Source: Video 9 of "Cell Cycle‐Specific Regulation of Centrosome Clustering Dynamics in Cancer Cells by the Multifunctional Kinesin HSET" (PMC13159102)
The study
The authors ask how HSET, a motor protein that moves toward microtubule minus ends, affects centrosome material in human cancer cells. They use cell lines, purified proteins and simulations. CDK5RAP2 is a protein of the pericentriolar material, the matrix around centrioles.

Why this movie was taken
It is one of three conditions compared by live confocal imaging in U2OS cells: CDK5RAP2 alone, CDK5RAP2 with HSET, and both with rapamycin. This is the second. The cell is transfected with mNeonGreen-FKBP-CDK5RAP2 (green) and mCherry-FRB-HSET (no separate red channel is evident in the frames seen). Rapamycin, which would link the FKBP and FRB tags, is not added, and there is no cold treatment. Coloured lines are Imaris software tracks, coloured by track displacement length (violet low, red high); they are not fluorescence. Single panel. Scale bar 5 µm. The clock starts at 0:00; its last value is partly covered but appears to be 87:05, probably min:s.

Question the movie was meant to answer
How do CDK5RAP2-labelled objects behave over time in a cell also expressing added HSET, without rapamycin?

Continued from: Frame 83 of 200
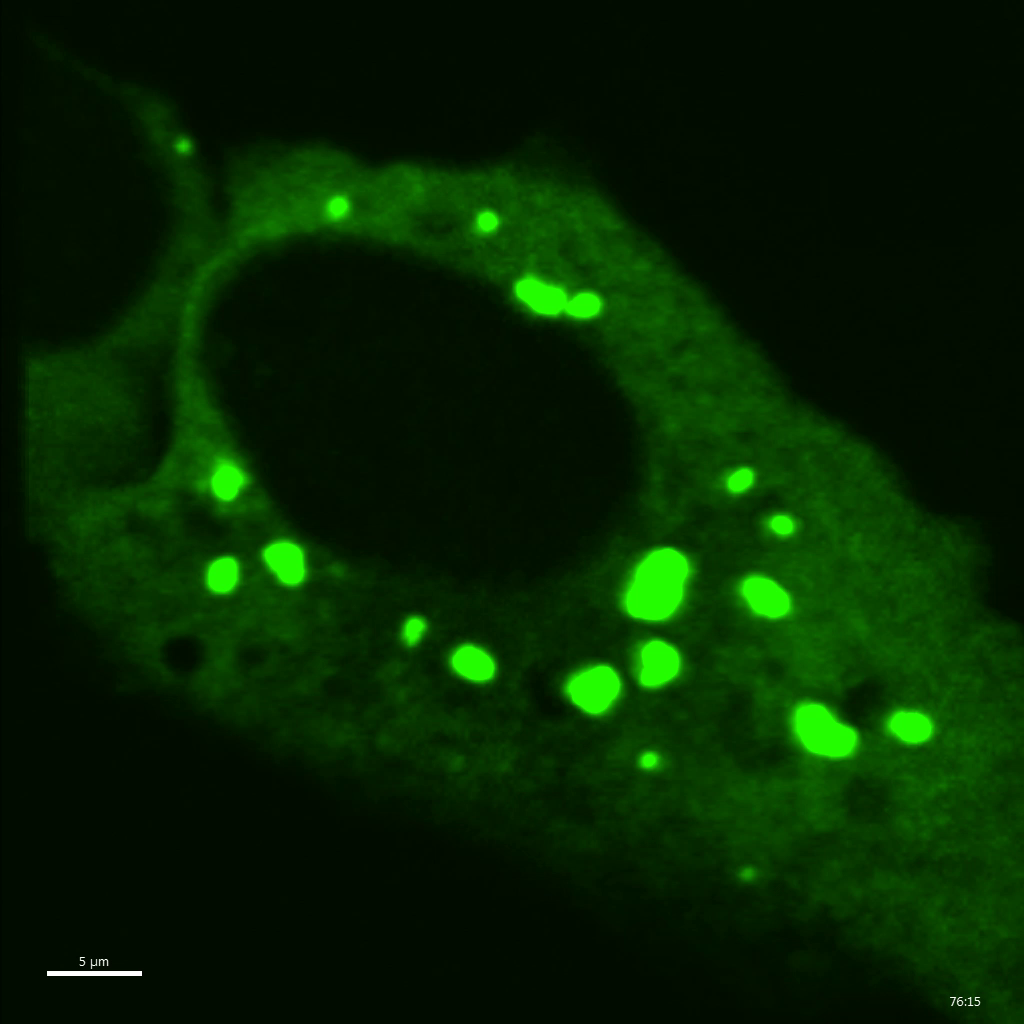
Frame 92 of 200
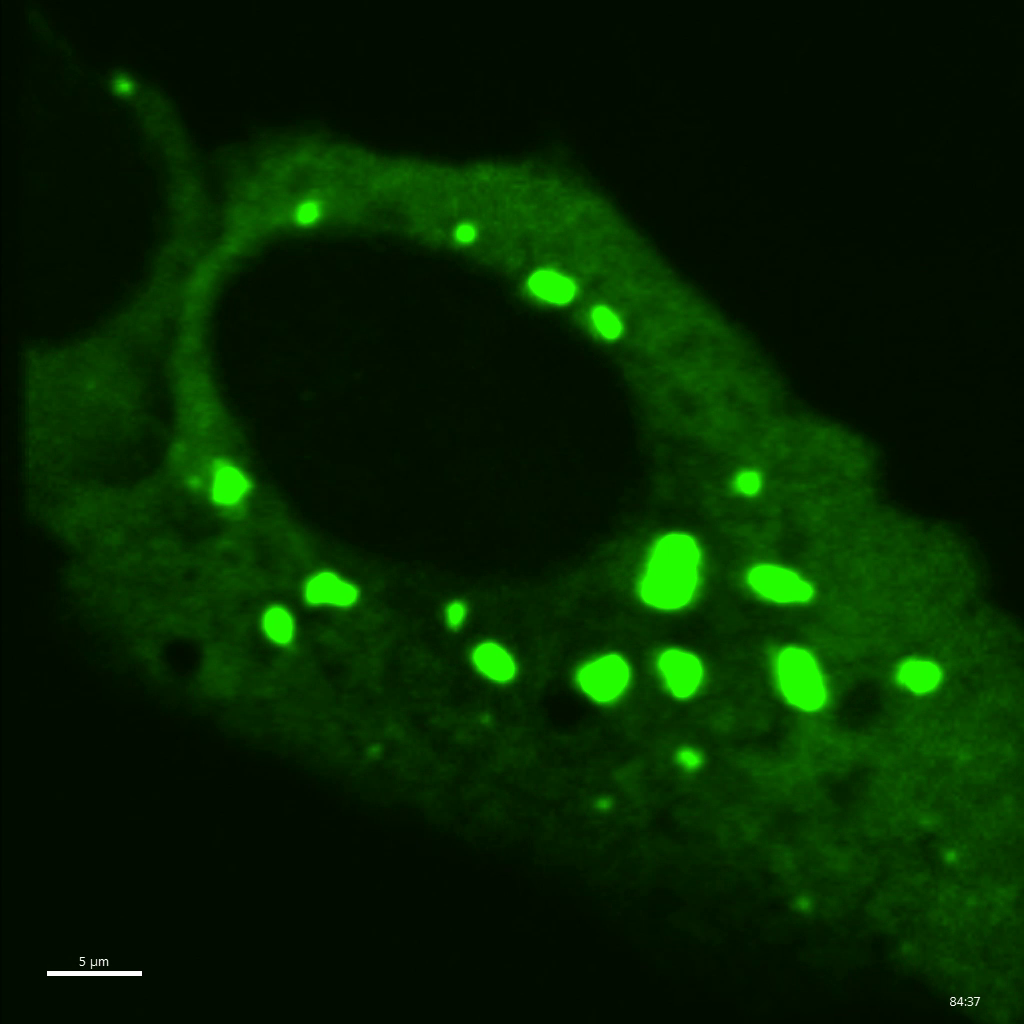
The CDK5RAP2 bodies are still trading partners: a seemingly settled contact fails while a new one forms. Above the nucleus, the necked pair holds through 79:02, gaps by 79:58, and ends with centres about 3.4 µm apart, as expected if the two had adhered without mixing. To the right of the mass, a small body moves from 3.2 to about 5.5 µm from its partner, then turns to a medium body, closing the last 3 µm between 81:49 and 83:41. It remains as a tapered tail, so any fusion is incomplete.

Two bodies left of the nucleus shift 3–4 µm toward the mass's side while their neighbour stays put, and a large body gains about 3 µm on the mass, passing a nearly stationary vacuole. Both look like transport more than bulk drift. Yet the mass and the body below it separate further. In the adjoining cell, a dot runs about 3 µm within a minute along the thin cytoplasmic rim beside that cell's nucleus, probably carried by a motor, though its direction relative to that cell's microtubules is unknown. Competing motors would fit the mixed behaviour; HSET's contribution remains unresolved.

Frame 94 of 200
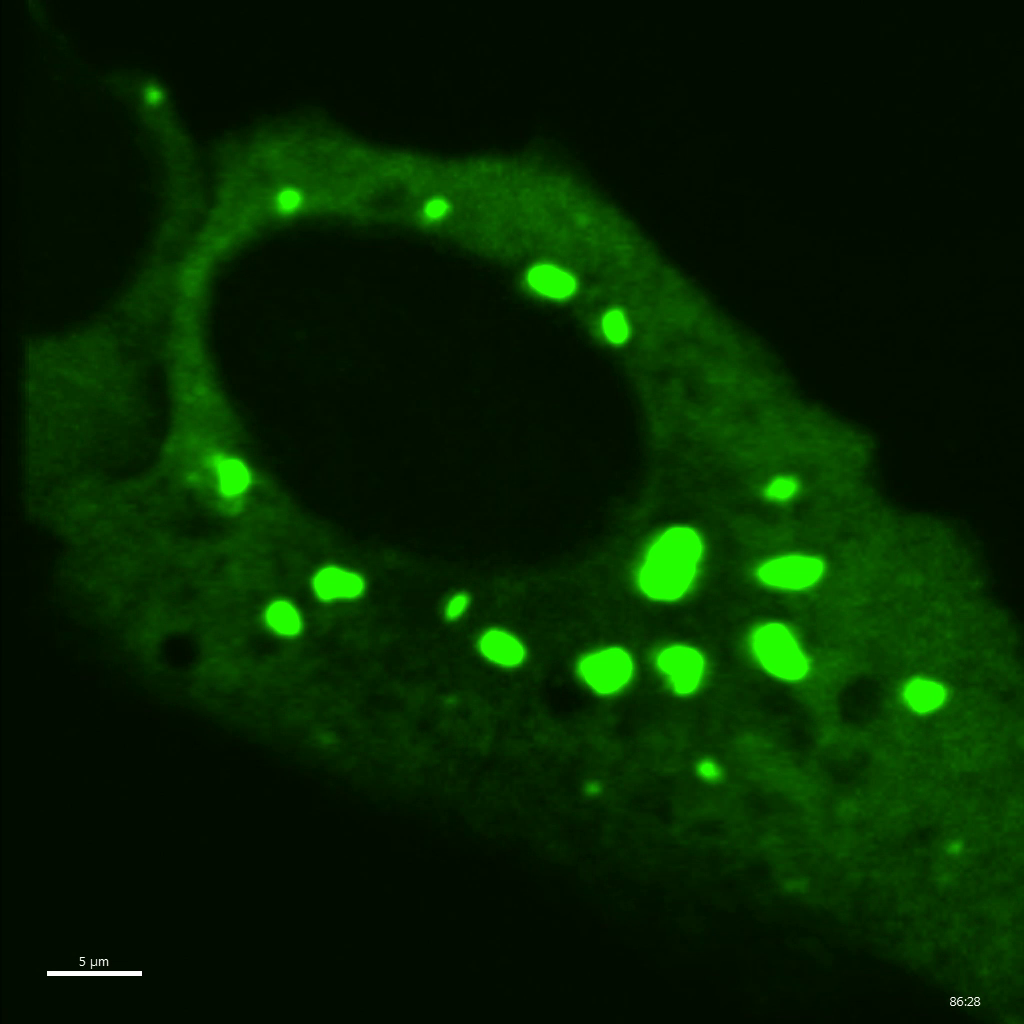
The CDK5RAP2 bodies remain mobile and still stop short of a single cluster: about seventeen bright bodies remain separate in this cell after 86 minutes, and no new fusion occurs in this interval. The large body beside the vacuole moves about 1.8 µm inward while the vacuole stays put, cutting its distance to the mass from roughly 8.8 to 7.4 µm. A small body nearby approaches the elongated one, from about 5.6 to 4.4 µm. These gradual approaches suggest weak pulling, probably through microtubules, though random motion remains possible over two minutes.

Other neighbours separate. The failed pair above the nucleus widens from about 3.5 to 4.1 µm, and the adjacent dot retreats by 2 µm. In the adjoining cell, the dot on the nuclear rim runs back by about 1.7 µm, mostly in the first minute, partly undoing its earlier run, as opposing motors could cause.

The elongated body turns and its tail smooths into a spindle outline. Mixing could do this, but rotation could too. HSET's share cannot be judged without the other conditions.

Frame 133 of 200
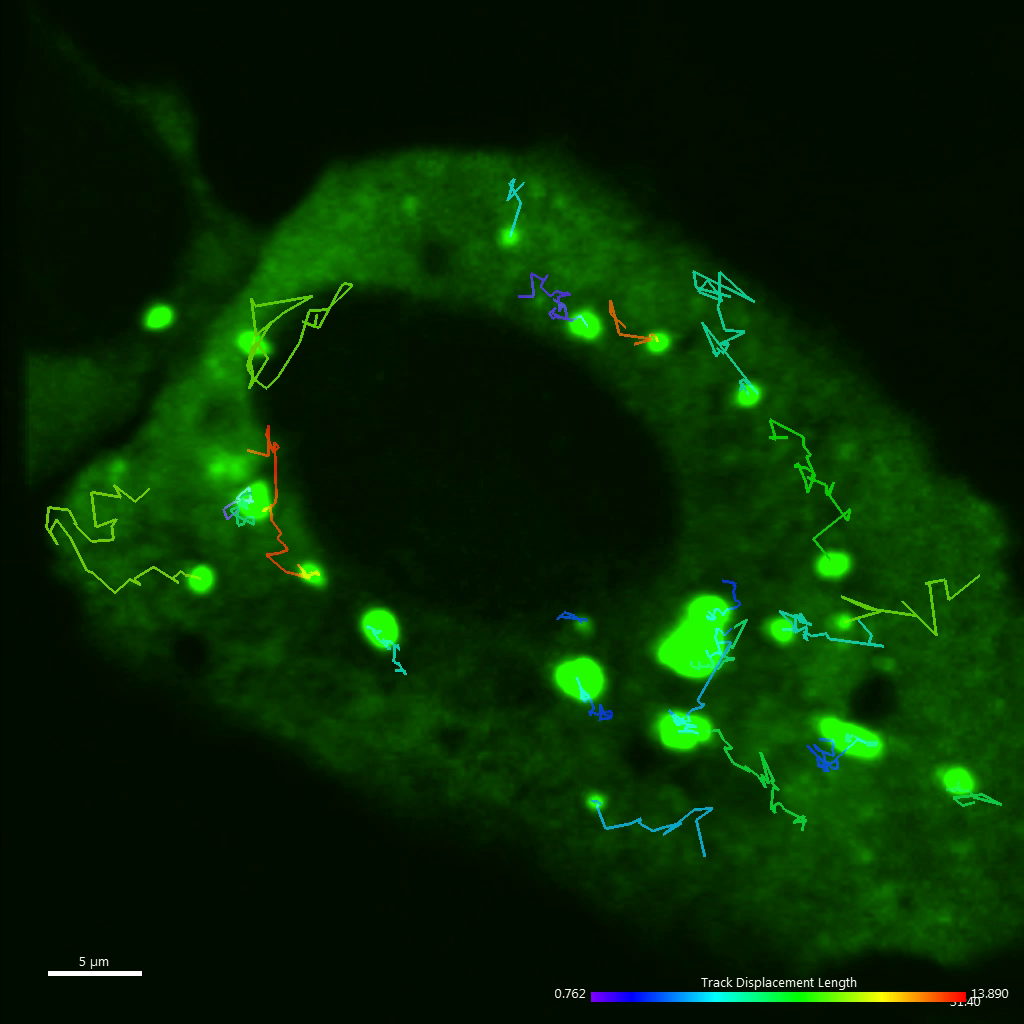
The clock is partly covered but appears to read 31:40, and the cell has its earlier layout, so this is the same recording replayed with tracks. The CDK5RAP2 mass has not regained its waist; we are back before it lost it.

The tracks show that smaller CDK5RAP2 bodies roam while larger ones mostly stay local. The mass and the large body left of it have short, tangled paths. Small bodies alternate tangles with straighter runs: two along the outer right cytoplasm have moved about 7 µm toward the mass's side, and another follows the nuclear edge for a similar distance. Another went to the left cell edge and came back, as noted earlier. This stop-and-go motion fits intermittent motor transport. Large bodies may move less because of drag or opposing microtubule attachments.

Track colour seems to reflect each whole track, since an orange path is so far only a few micrometres long. About twenty bodies here against roughly eighteen at 86:28, in one plane, means contacts produce little net consolidation. HSET's share remains unresolved.

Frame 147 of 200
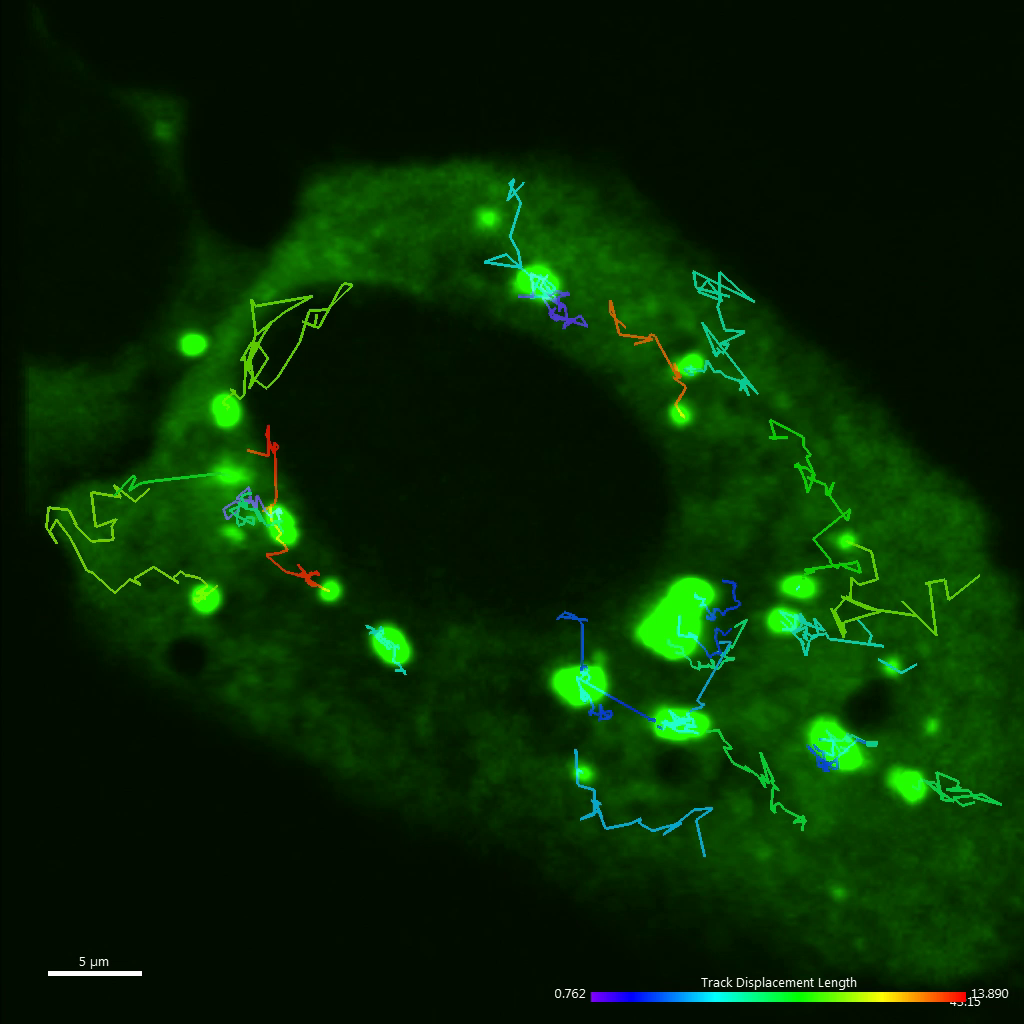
The CDK5RAP2 bodies pair, swap neighbours and part again in this replay (about 31:40 to 43:15), and the tracks show who moves. Above the nucleus, a small body crosses about 6 µm to a nearly stationary larger one, then the joined pair shifts 2–3 µm back along the arrival route. Moving as one suggests mechanical linkage, perhaps through shared microtubules, though the cell also changes shape slightly.

Beside the mass, the small body that touched a medium one leaves and heads about 5 µm away, confirming that earlier escape. A larger body meanwhile takes its place, closing from 4.3 to 2 µm. Along the upper right of the nucleus, the other pair closes to roughly 1.5 µm while swivelling, then reopens to 2.7. Such exchanges fit transient microtubule links, with HSET's part unproven.

Some long straight track segments probably join different bodies: on the left, one ends on a dim body already present at 31:40, so it should not count as fast transport.

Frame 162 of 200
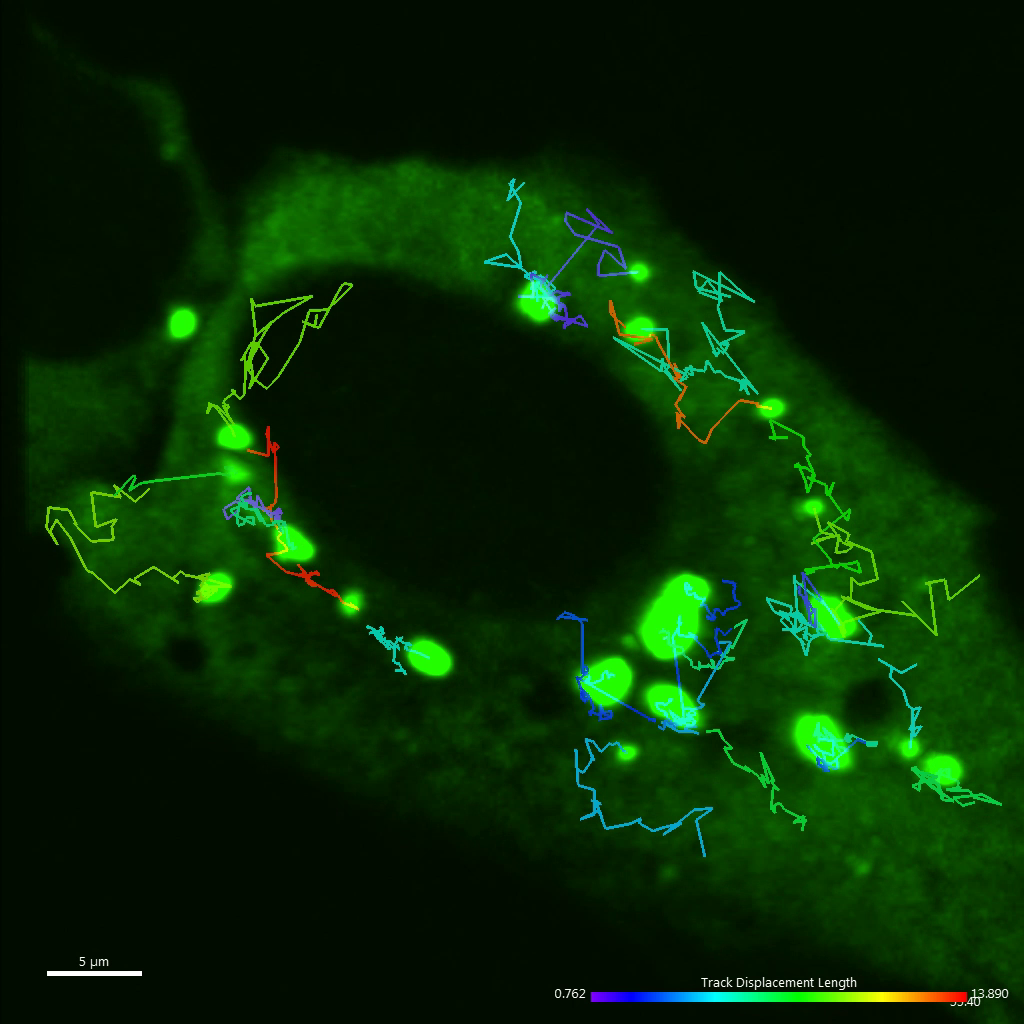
The joined CDK5RAP2 bodies beside the mass now travel as one unit, which strengthens the case for a lasting mechanical link. In this replay (about 43:15 to 55:40) the pair touches, gaps, rejoins, then moves about 2.7 µm toward the upper cytoplasm and 3 µm back without parting. Such out-and-back motion fits opposing motors pulling on a shared cargo, though microtubules remain unseen.

Elsewhere bonds fail. The restless pair by the upper nucleus ends about 8 µm apart as its smaller member heads outward. Near the vacuole, the dot formed by two merging dots runs to within 2 µm of its peripheral neighbour.

Bodies along the lower left nuclear edge creep 1–2 µm toward the mass while a nearby vacuole stays put, and the mass's two large neighbours close by about 1 µm. Slow pulling is likely, but nuclear shape change may contribute.

Two long track segments jump between different bodies, so displacement colours can mislead. HSET's share is unresolved.

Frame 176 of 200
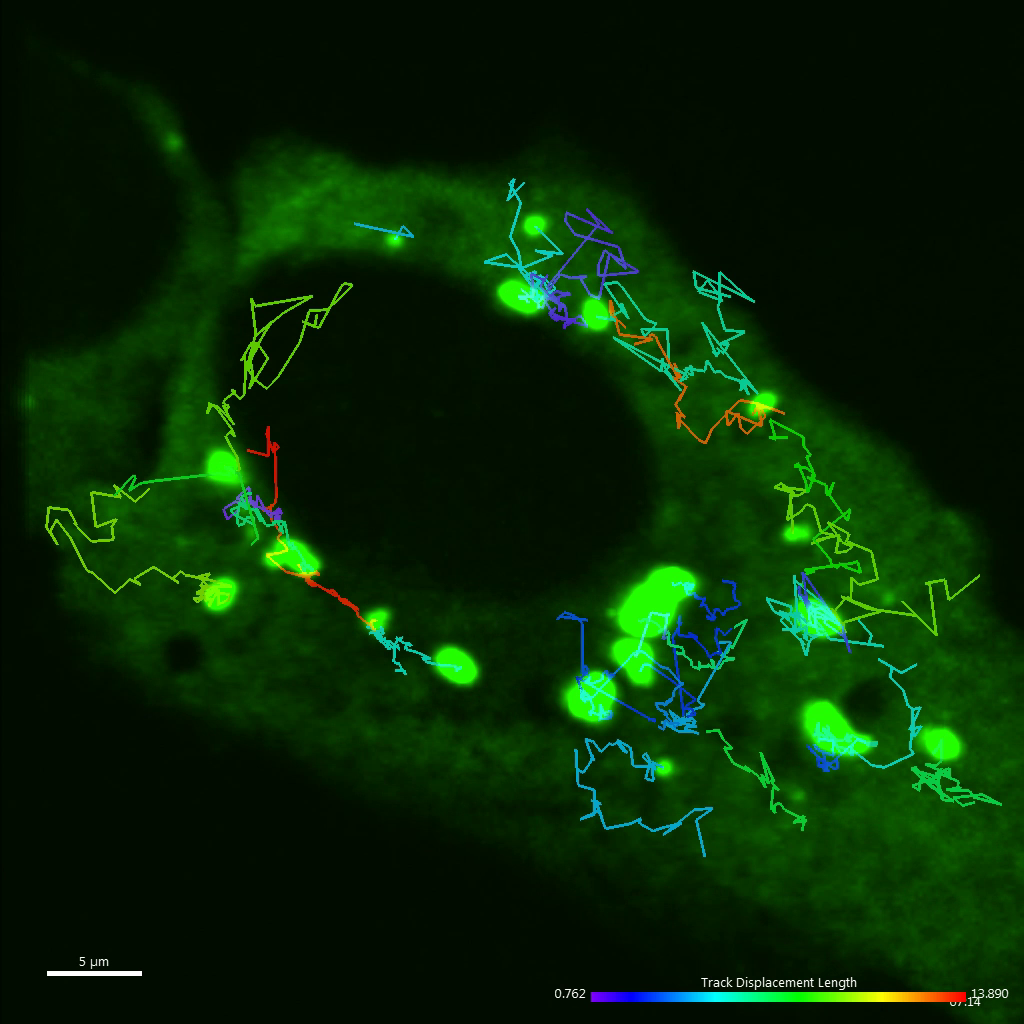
The CDK5RAP2 bodies around the mass gather into a crowded chain (about 55:40 to 67:14 in this replay). The elongated body leaves its lower neighbour's flank, travels about 3 µm and presses against the mass, keeping distinct lobes. Across the lower nuclear edge, a large body and a small one creep another 1.4–1.7 µm the same way while the vacuole stays put, so the gap to the mass's left neighbour falls from about 9.4 to 7.4 µm. Shared, slow pulling is probable.

Small bodies behave differently. One on the right strays about 2.5 µm and returns almost to its start, so net displacement understates its motion, as opposing motors would predict. In what looks like the adjoining cell, another runs roughly 9 µm within about 4 minutes to the recording's edge, too directed for simple diffusion and probably motor-driven.

The pair left of the nucleus is now one compact body, supporting fusion there, while the vacuole-side body keeps its captured dot as a tail. HSET's share stays unresolved.

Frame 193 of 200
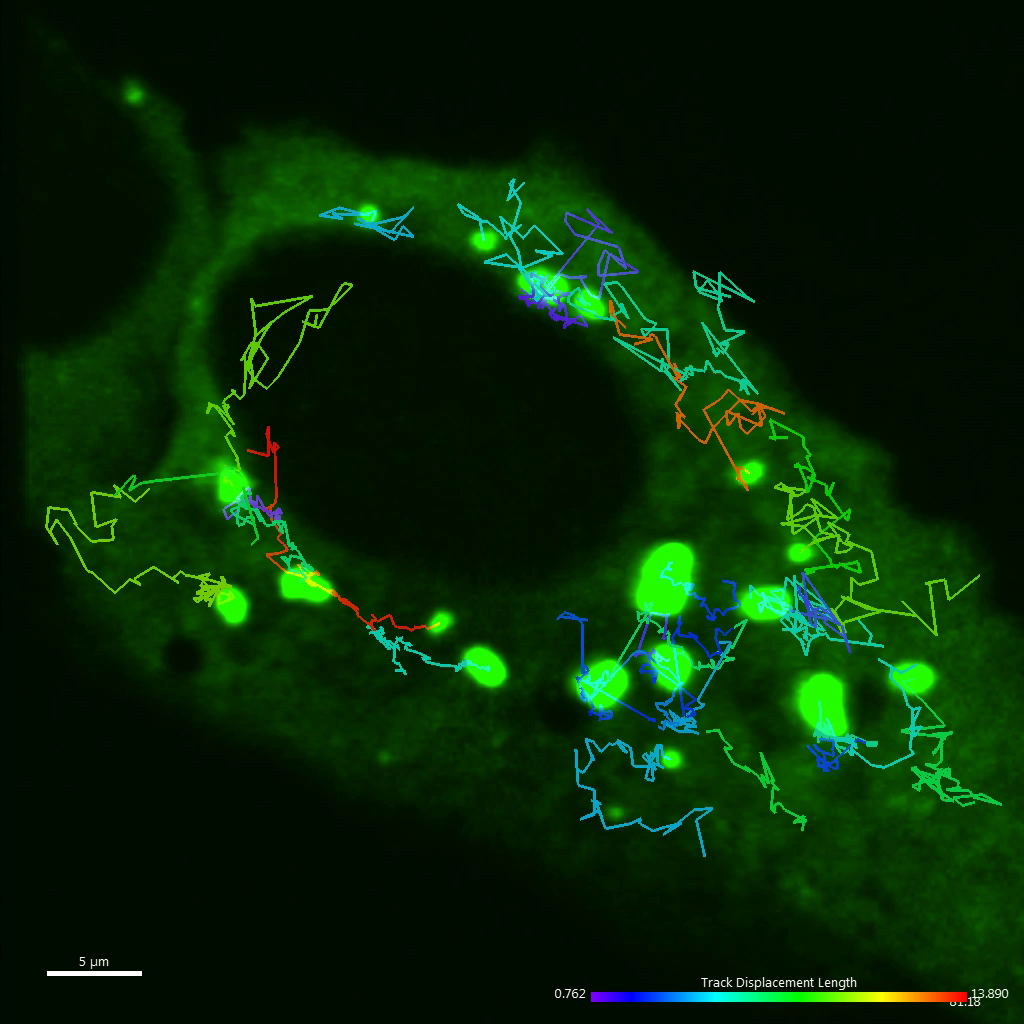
The CDK5RAP2 bodies show persistent transport without lasting assembly (about 67:14 to 81:18 in this replay). The track with the largest net displacement, roughly 13.5 µm, belongs to a small body following the nuclear rim toward the mass. It gains another 3.3 µm gradually here while a nearby vacuole stays put, so sustained pulling along microtubules is probable, although passing close to larger bodies could have confused its identity.

On the other side of the nucleus, a small body instead waits, jumps about 4.5 µm within a few minutes, then stalls short of its neighbour, as a motor engaging and detaching would produce. A larger body also closes on the mass, from about 8.5 to 5.4 µm, with much of that early, so size does not prevent directed movement.

Proximity still does not secure fusion. The body pressed against the mass pulls away and becomes rounder, and the pair above the nucleus meets and then reopens a narrow gap. Surface adhesion therefore remains weak or is overcome by opposing forces; HSET's share is unresolved.

